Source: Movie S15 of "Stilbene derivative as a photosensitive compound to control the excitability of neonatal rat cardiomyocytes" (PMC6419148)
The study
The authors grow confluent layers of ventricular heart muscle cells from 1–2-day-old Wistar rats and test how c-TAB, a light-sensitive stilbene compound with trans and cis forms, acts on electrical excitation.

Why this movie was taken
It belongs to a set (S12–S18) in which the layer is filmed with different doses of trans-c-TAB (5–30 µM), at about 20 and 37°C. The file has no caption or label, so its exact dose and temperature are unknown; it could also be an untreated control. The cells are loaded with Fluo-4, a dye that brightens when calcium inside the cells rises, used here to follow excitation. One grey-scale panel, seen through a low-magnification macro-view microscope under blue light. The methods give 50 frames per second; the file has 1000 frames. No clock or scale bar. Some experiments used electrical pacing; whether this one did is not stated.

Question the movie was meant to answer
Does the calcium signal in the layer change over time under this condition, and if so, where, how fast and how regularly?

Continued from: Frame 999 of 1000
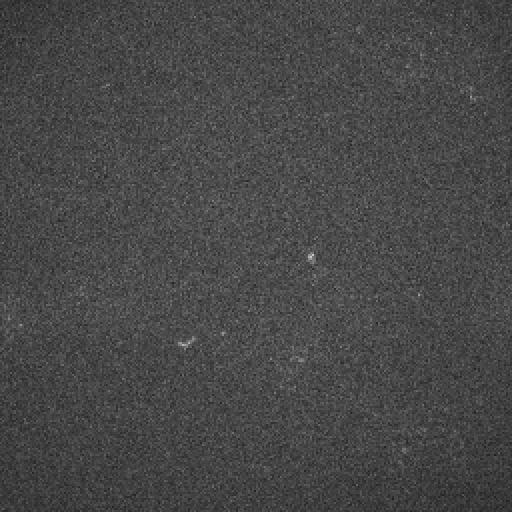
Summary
Ventricular myocytes pass action potentials through gap junctions. Each action potential opens calcium channels and releases stored calcium, which SERCA and the sodium–calcium exchanger then clear; Fluo-4 reports that rise and fall. The movie lasts about 10–20 s, depending on playback.

A weak wave was already moving toward the centre when filming began; it ended near the centre and the lower right. Waves from the right margin then built long, ragged fronts around frames 291 and 757, joined by a separate group from the bottom margin, and both passed on to the lower left. Between them, an early second wave came from the upper right around frame 407. It faltered near the centre and met a focus-like lower-right activation, after which the centre was quiet until the next right-hand front. A last right-hand wave, after frame 843, conducted only through its lower part.

Excitation therefore persisted as slow, narrow, often broken waves. Probably the current reaching cells ahead was marginal.

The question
Yes, the calcium signal changes over time. Fronts advance about a tenth of the field in 0.3–0.6 s, and each cell's rise lasts about 0.3–0.6 s at half height, so the active band is narrow. The edges are fairly regular: the upper right peaks near frames 81, 317, 543 and 745, the upper margin near 147, 385, 613 and 835, and the right margin near 219, 463, 699 and 897. Intervals are 198–244 frames, about 2–5 s. The interior is not regular: central cells fire near frames 65, 309, 415 and 785, and the lower left at about every second edge beat.

Overall the answer is partial. Without a scale or certain timing, true velocity cannot be measured; low signal may hide connecting cells, especially left of the centre, where much tissue never visibly fires. Other movies of the set show repeated firing every 58–70 frames (S12–S14), a pattern like this one (S16) or only sparse firing (S18), but their conditions are unknown too, so none serves as a matched control and the cause cannot be assigned.

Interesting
First, cells just below the persistent bright spot fire late around frames 325 and 801, and only faintly in the early wave near frame 437, about 110 frames after the previous one. Slow recovery, poor coupling or low excitability could each explain this. I am moderately confident of the delay, less of its cause. Paired stimuli at set intervals, with voltage mapping and connexin 43 staining, could separate them.

Second, the lower-right activation near frame 404 starts as a small spot surrounded by quiet cells, so a local focus is likely (moderate confidence). The bottom groups before frames 291, 757 and 970 are different: they appear near the bottom margin, probably by a route outside the view. A wider view would test both.

Third, the three edge sites fire in a fixed order, upper right, then upper margin 66–90 frames later, then right margin 62–86 frames after that. One source or circuit, mostly outside the view, would explain this better than independent ones; confidence is moderate. A wider recording with a pacing log, plus phase mapping, could distinguish pacing, a focus and re-entry.

